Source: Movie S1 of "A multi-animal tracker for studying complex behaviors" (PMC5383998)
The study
The authors present MATLAB software that records, detects and tracks many animals at once, using user-trained animal recognition and a position predictor for collisions. They apply it mainly to C. elegans chemotaxis, cue integration and locomotion during ageing.

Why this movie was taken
It is a demonstration of the tracker on worms. Chemotaxis assays use wild-type (N2) young adults on an agar plate at 20 °C, in plain greyscale imaging without fluorescence. Worms are loaded at one corner of an equilateral triangle (edge 3 or 4 cm; the paper gives both). Agar plugs with attractant or control buffer sit on the lid at the other two corners, not touching the plate's agar. The printed file name suggests isoamyl alcohol (probably 0.5 × 10⁻⁴) against control; which plug is which is not labelled. Red lines are software-extracted trajectories; blue crosses and magenta numbers are presumably current positions and track identities. Axes are in pixels. Assays were recorded at 1 frame/s; many frames in this file are repeats and no clock is printed.

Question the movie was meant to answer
How well does the software detect and follow individual worms, and where do they move over time?

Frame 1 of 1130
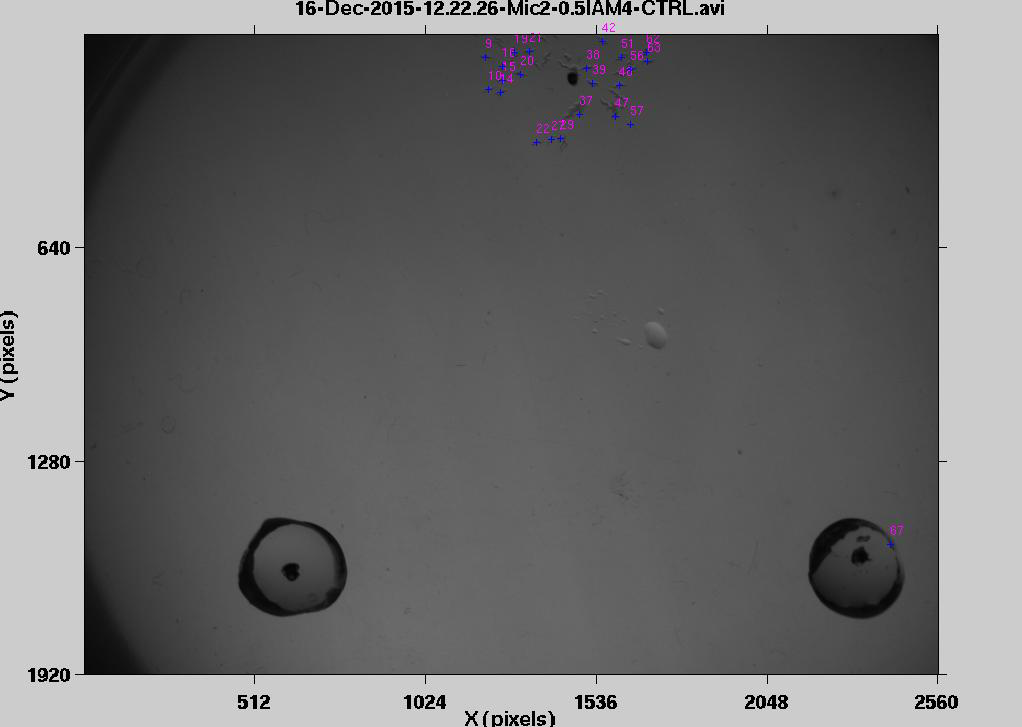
These young adult C. elegans are about to search for an odour source, and here nearly all of them are still at the loading corner. About two dozen tagged animals, plus some untagged, tangled ones, surround the dark mark there. Some already lie outside the clump toward the open agar, so dispersal has probably begun, although a single frame cannot show motion and no trajectories are drawn yet.

The two ringed plugs at the far corners hang from the lid, so odour reaches the worms through the air and should form a shallow, invisible gradient. In other work, isoamyl alcohol is sensed mainly by the paired AWC neurons, which odour quiets and odour removal activates through cGMP-gated TAX-2/TAX-4 channels. Downstream interneurons such as AIY and AIB then tune turning: worms moving down-gradient reverse and reorient more often, while gradual steering curves forward runs toward the source. Body-wall muscles carry this out as undulatory crawling.

The assay asks whether these decisions add up to a population bias toward one plug, and whether each animal can be followed. The lone tag 67 on the rim of one plug is probably a false detection of its edge, not an early arrival, as no worm body is evident there.

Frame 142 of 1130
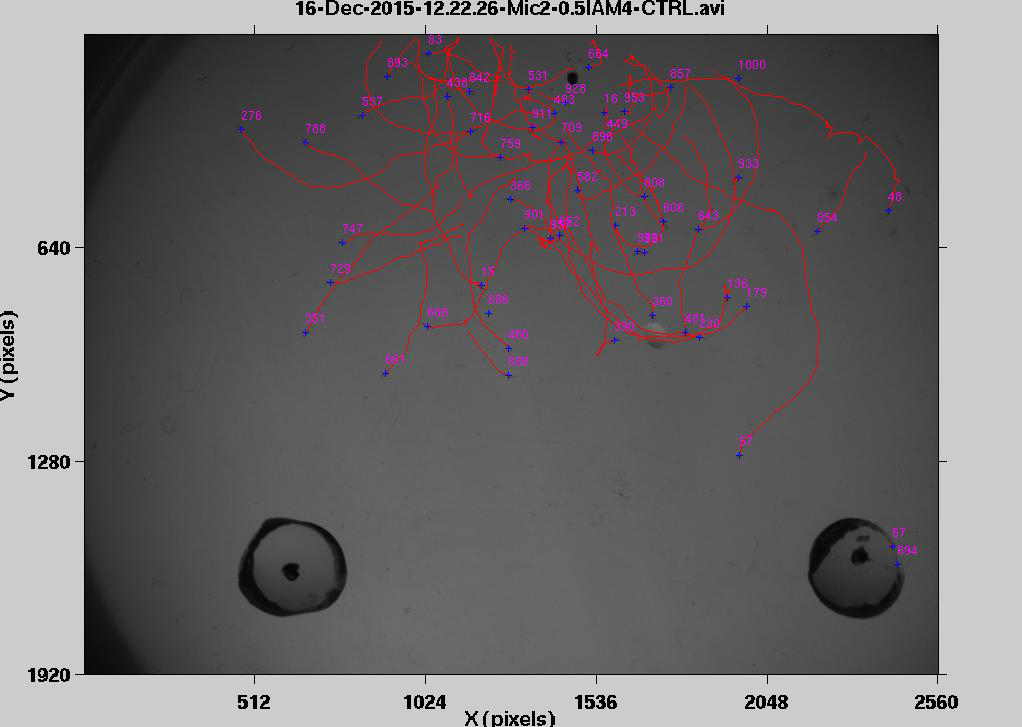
The worms have gone from a crowded clump to active dispersal, fanning out over the upper half of the plate. Long, smoothly curving tracks show sustained forward crawling, while kinks and a knot of tight loops below the loading point suggest reversals and sharp turns. None has reached a plug, so there is no clear population bias yet. Worm 57, the furthest along, ran down the far flank and then veered inward between the plugs, so even this long run is not a direct approach to a source.

Worms 136, 179 and 230 descend one after another along almost the same arc, which bends back away from the plugs near the pale spot. They may be following the leader's groove or chemical trace, or responding to the same agar feature; odour steering alone would probably not superimpose their paths so closely.

Tag 67 has stayed on the plug rim, now joined by 694, strengthening the false-detection reading. Identity numbers reaching 1000 greatly exceed the worm count, probably because crowding and contacts break tracks.

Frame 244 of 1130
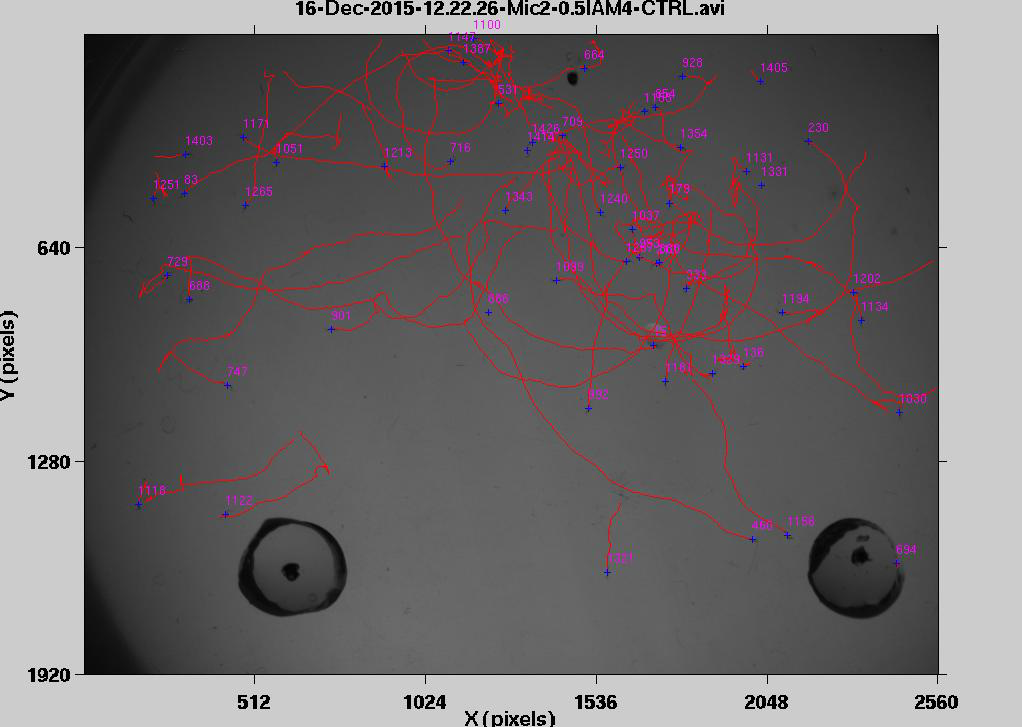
The worms are now exploring most of the plate, and the leading few have come close to both plugs, so no preference has emerged. Worms 460 and 1156 converge on one plug from separate routes, as odour-guided steering could produce, yet 1118 and 1122 also reached the neighbourhood of the other. Worm 1122 got there after a sharp kink, probably a reversal and reorientation, while 1118 ran past toward the plate's side. Worm 57 kept descending between the plugs and left the view, so its long run was not a successful approach.

The three worms on the shared arc have parted: 230 crawled outward and then back toward the loading side, 179 turned back, and 136 shuttled locally. Any trail cue therefore shaped their paths only briefly. Most animals still wander far from either source, with dense kinked tracks suggesting frequent turning, as in local search.

Tag 67 vanished from the plug rim without moving off, further supporting a false detection.

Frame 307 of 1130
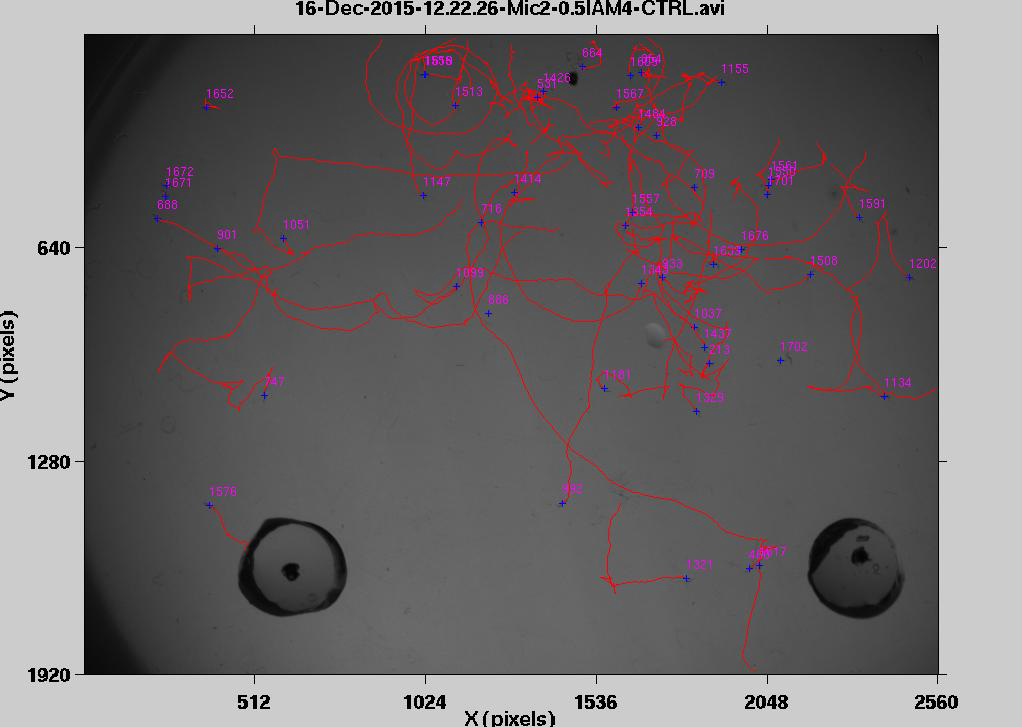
A slight lean toward one plug is appearing, though it rests on only a few worms. Worm 1156 reached that plug's rim and lost its tag, and an untagged worm, almost certainly the same one, then moved about beneath the plug. It crossed to the far side, turned and came back instead of crawling straight out. Worm 460 has lingered nearby, and 1617 crawled in from the plate's lower edge to join it. Worm 1321 paused in a small zigzag, then turned sharply and ran straight toward them. That sequence is what reversal and reorientation followed by an up-gradient run would look like, perhaps as AWC activity falls with rising odour.

At the other plug, 1122 reached the rim and was lost there. Worm 1576, probably the same animal retagged, then appeared at the same spot and crawled away, while 1118 was lost near the plate's dark edge. If this difference grows, the first plug is probably the attractant.

Most worms remain on the loading side of the plate, with kinked tracks or large loops. Worm 992 advances slowly between the plugs, whereas 901 has moved back toward the loading side. Tag 694 disappeared from its plug rim without moving off, so it was probably another false detection.

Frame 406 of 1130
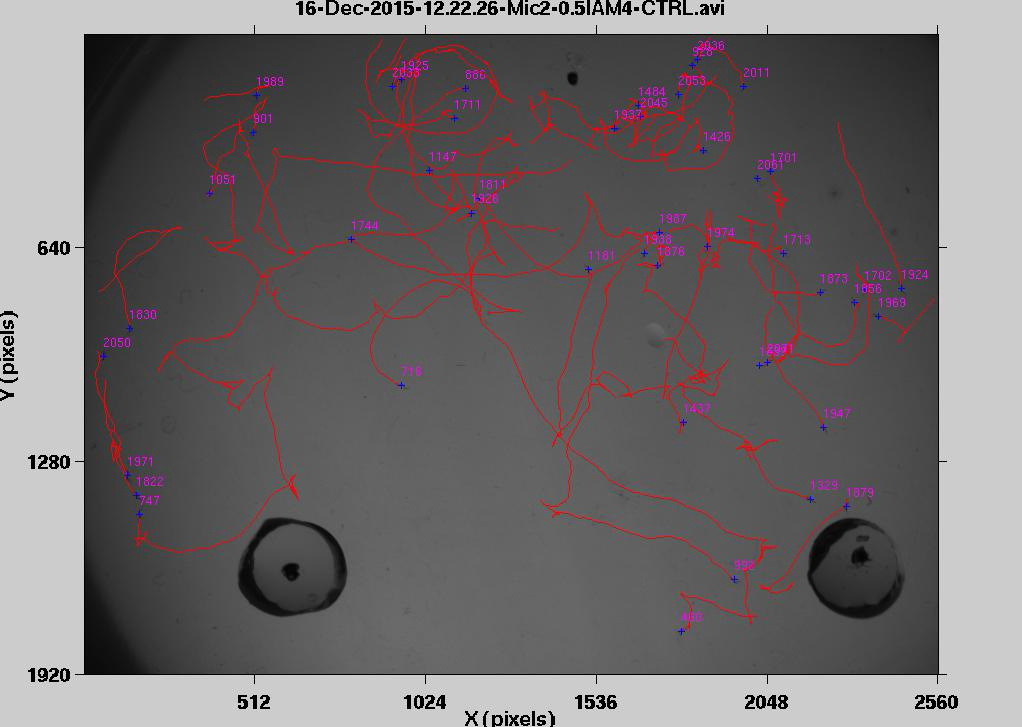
The lean toward the plug that worm 460 visited is strengthening modestly, because new worms keep arriving while 460 itself crawls away. The worm that had been beneath the plug probably came out at the lower rim as 1767, then soon turned and went back to the rim, as falling odour would prompt. Worm 992 ended its slow, kinked wandering between the plugs with a turn and a long, nearly straight run toward it. Worm 1879, probably 1321 or 1617 renumbered, swept along the plug's inner side to its upper rim, and 1329 and 1947 are descending the plate toward it.

At the other plug, 747 came close, made a zigzag of probable reversals, then skirted past and away to the plate's flank. It is now climbing to meet 1822 and 1971, which come down the flank in line. Their route overlaps 1576's earlier track only in its upper part, so the plate edge or each other's tracks may guide them.

This contrast fits odour-biased turning, but steering remains noisy: 1181 got between the plugs, then ran back toward the loading side. Many worms still loop there, although the loading point itself has emptied.

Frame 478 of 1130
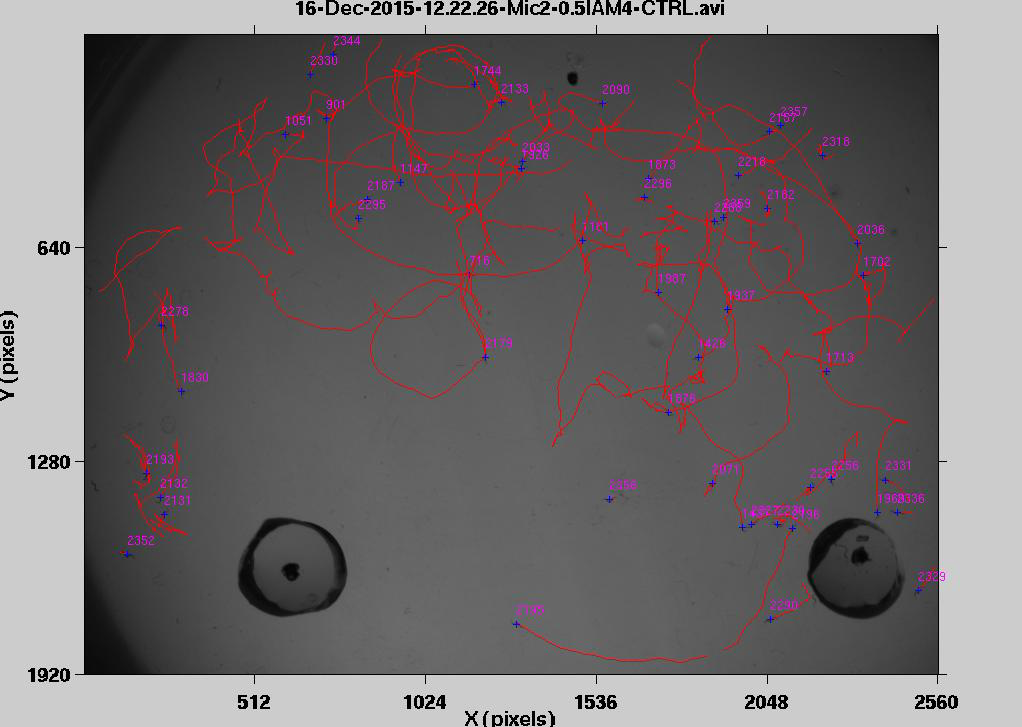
The worms are now gathering around the plug that 460 visited, the clearest sign so far that it holds the attractant. About ten tags lie within a short crawl of it, while none touches the other plug's rim. Worm 992 completed its run to the rim and was lost there. One or two untagged worms were then visible beneath this plug, so some lost animals had gone under the source; none lies under the other. Worm 1437, after a long stay midway down the plate, curved down to the plug's inner side, and 1969 descended to its upper edge.

Arrivals probably turn back when they overshoot, as falling odour reactivates AWC and triggers reorientation. One retagged worm from the lower edge climbed back along the plug's inner side, yet its neighbour there ran away toward the middle, so retention is leaky. More worms were already on this side of the plate, which could contribute, and broken tracks make the count approximate.

The flank group near the other plug made only short, kinked movements without approaching it. Worm 716 looped back toward the loading side, where many still search.

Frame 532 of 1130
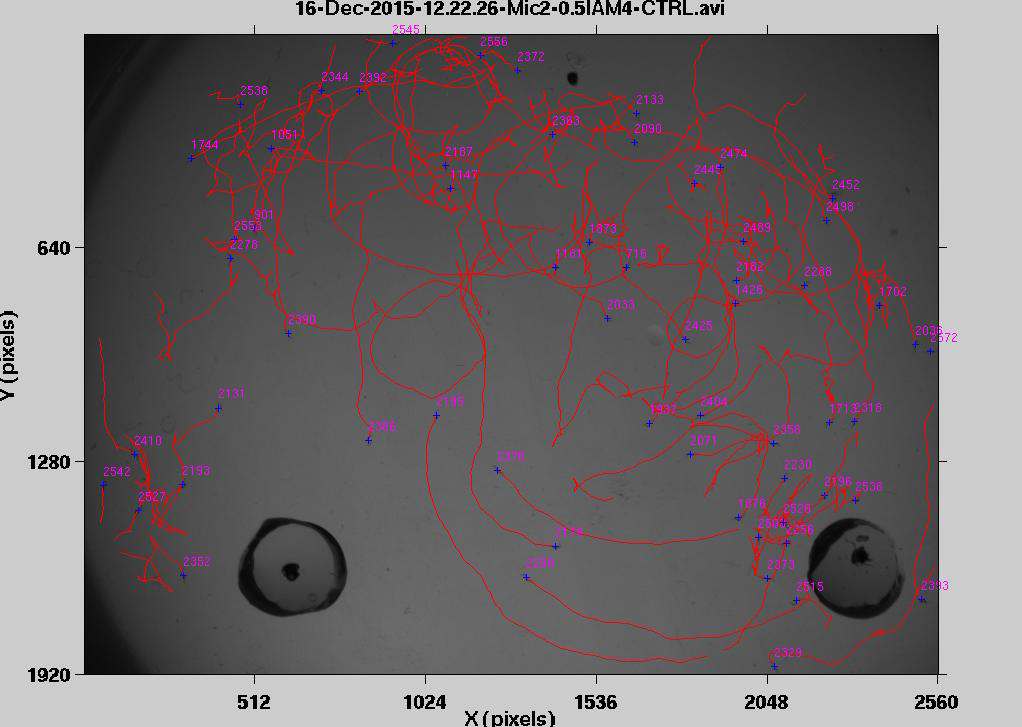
The cluster at the favoured plug persists as a balance of arrivals and departures. About ten tags remain near it, mostly on its inner side, where dense, short, kinked tracks suggest repeated reversals that keep worms in the odour-rich area; one or two untagged worms are also visible beneath it. Worm 1876 descended to join them, 2393 came down the outer flank, and 2356 made a sharp turn mid-plate and then ran in their direction.

Yet retention stays leaky: the earlier runaway curved back up the plate, and 2290 and 2376 left the plug area along similar broad arcs. Long forward runs away from the odour suggest that turning failed to correct these worms, perhaps because the distant gradient is shallow or AWC has begun to adapt; the movie cannot separate these. Worm 2179 curves down past them toward the plug.

The other plug is not simply ignored. Worm 1830 left the flank group and ran to its rim, where its tag was lost, and a worm body was then visible moving without pause beneath that plug toward the opposite rim. Still, 2131 and 2278 moved away, so the population bias holds.

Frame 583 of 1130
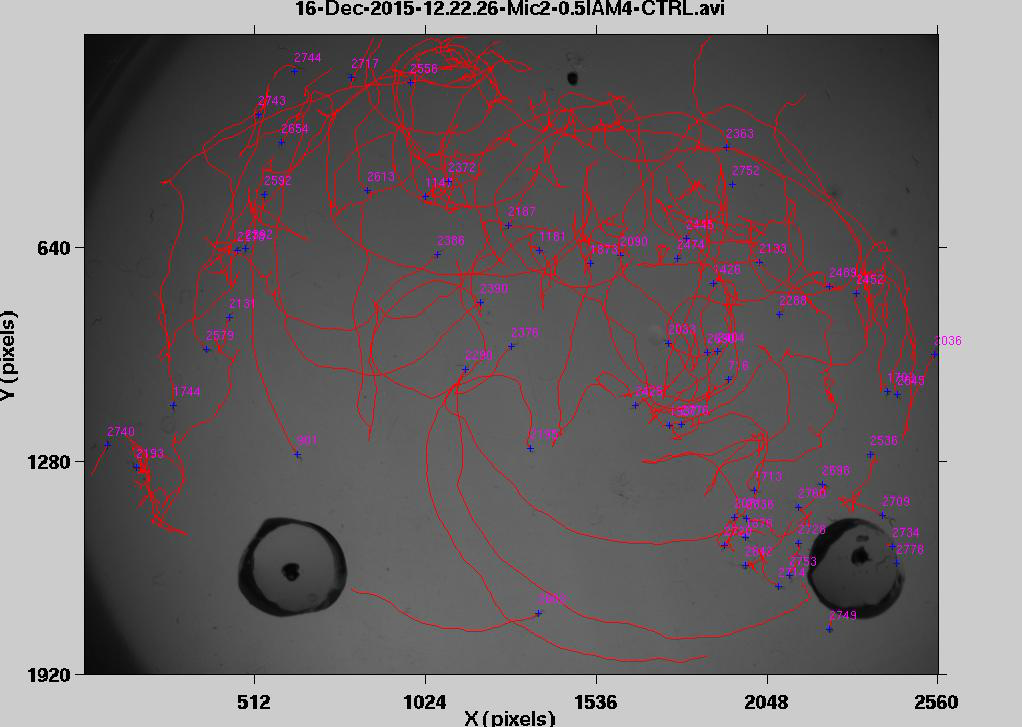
The population bias is sharpening: worms keep entering the cluster at the favoured plug, which now has about a dozen tags and a few untagged worms beneath it, and its neighbour's rim is empty. Worm 2071 turned out of mid-plate and ran to the cluster's inner side, while 1713 descended more slowly to the same area. Short, tangled movements there again fit turning triggered by small drops in odour.

The worm crossing beneath the other plug, almost certainly 1830, came out of the far rim without pausing, gained a new tag and crawled steadily across the lower plate toward the favoured side. So that plug did not make it turn. The flank group shrank to two tags through departures and lost identities, though 901 made a long run toward that plug.

About halfway down the plate, 716 joined 2033, 2404, 2425 and 1937 in looping local search, probably where the gradient guides them weakly. Worm 2179 also angled up toward this group, so my earlier reading that it was heading for the plug was wrong. Worms 2290 and 2376 continued away, so retention remains incomplete.

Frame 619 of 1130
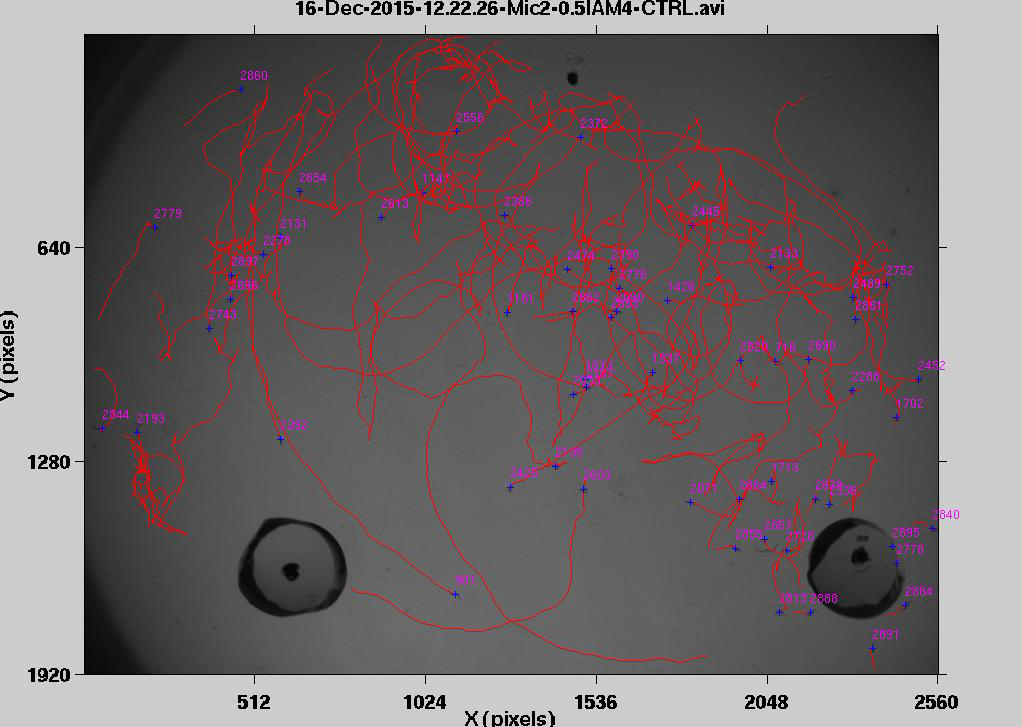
The cluster at the favoured plug holds rather than grows: about a dozen tags remain, mostly along its inner side. Worm 2536 descended into it, and 1876 shuttled around the plug's lower inner edge before its tag was lost. Such short movements, with little net travel, fit continued turning close to the odour. The two tags on the outer rim stayed in place, one merely renumbered, so they are probably false detections and my earlier counts slightly high.

At the other plug, 901's long run passed close by and continued across the lower plate. The worm that had come from there turned up between the plugs, so it was not heading for the cluster as I suggested. One more worm neared the upper rim, where its tag was lost. None visibly settled.

The halfway-down group broke up: 2425 ran toward the middle, 2776 toward the loading side, and 716 outward. Their different directions suggest that odour only weakly biases movement there.

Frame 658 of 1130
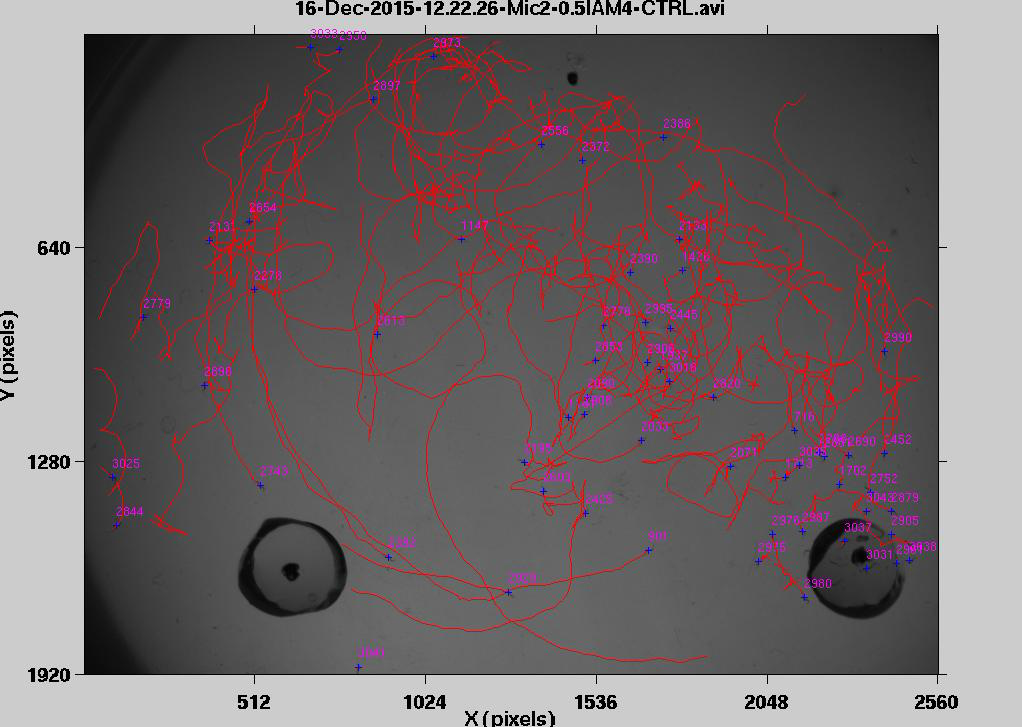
The worms are arriving at the favoured plug in a wave, the strongest sign yet that this plug carries the attractant. Worms 2288, 2881 and 2690 draw together and descend toward it almost in file, with 716 behind; 2452, 2752 and 1702 descend nearer the outer side. Close to twenty tags now lie at or above the plug, although renumbering and rim detections may inflate the count. Several worms, mostly untagged, are visible beneath it, while none lies under the other plug. The steady, convergent crawling suggests that AWC-guided steering and suppressed turning are working better here than at mid-plate, where tangled search continues. Shared tracks could contribute too.

From the opposite flank, 901 turns its long run upward toward this side. Worm 2392 and a newly tagged animal follow much the same arc past the other plug without stopping, so that plug shows little ability to hold them.

Retention of individuals is still not proven, as crowding around the favoured rim and passage beneath it break identities. The knot of track on the far flank disappears when tag 2193 is lost, so it does not show that worm leaving.

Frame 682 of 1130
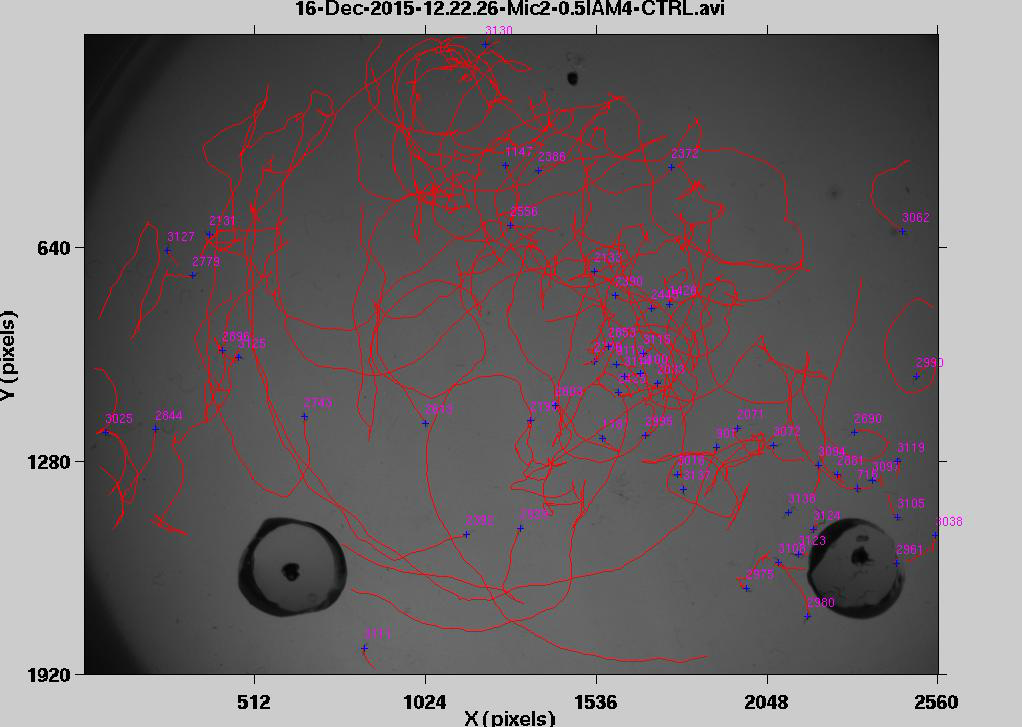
The wave is breaking up just above the favoured plug, but worms are collecting at the source itself: about four or five untagged bodies are visible beneath the plug, against none under the other. Worms 716 and 2881 descended, then slowed to little net progress above the rim, while 2690 looped back up the plate. Such slowing and turning fits odour no longer rising along their paths, though contacts could also interrupt runs: three worms on the outer side met, as did several on the inner side, and their tags were replaced. Worm 1702 went furthest, down the inner side, before its tag was lost. About fifteen tags remain nearby, so the tags alone undercount the worms there.

Steering farther away looks weak. Worm 901 climbed past towards mid-plate, joining 2071 in drifting away, and 2392 with its companion turned up between the plugs. Worm 2425 returned to the mid-plate knot, but 3016 left it downwards, and 2990 turned back at the outer edge of view. No worm settled at the other plug.

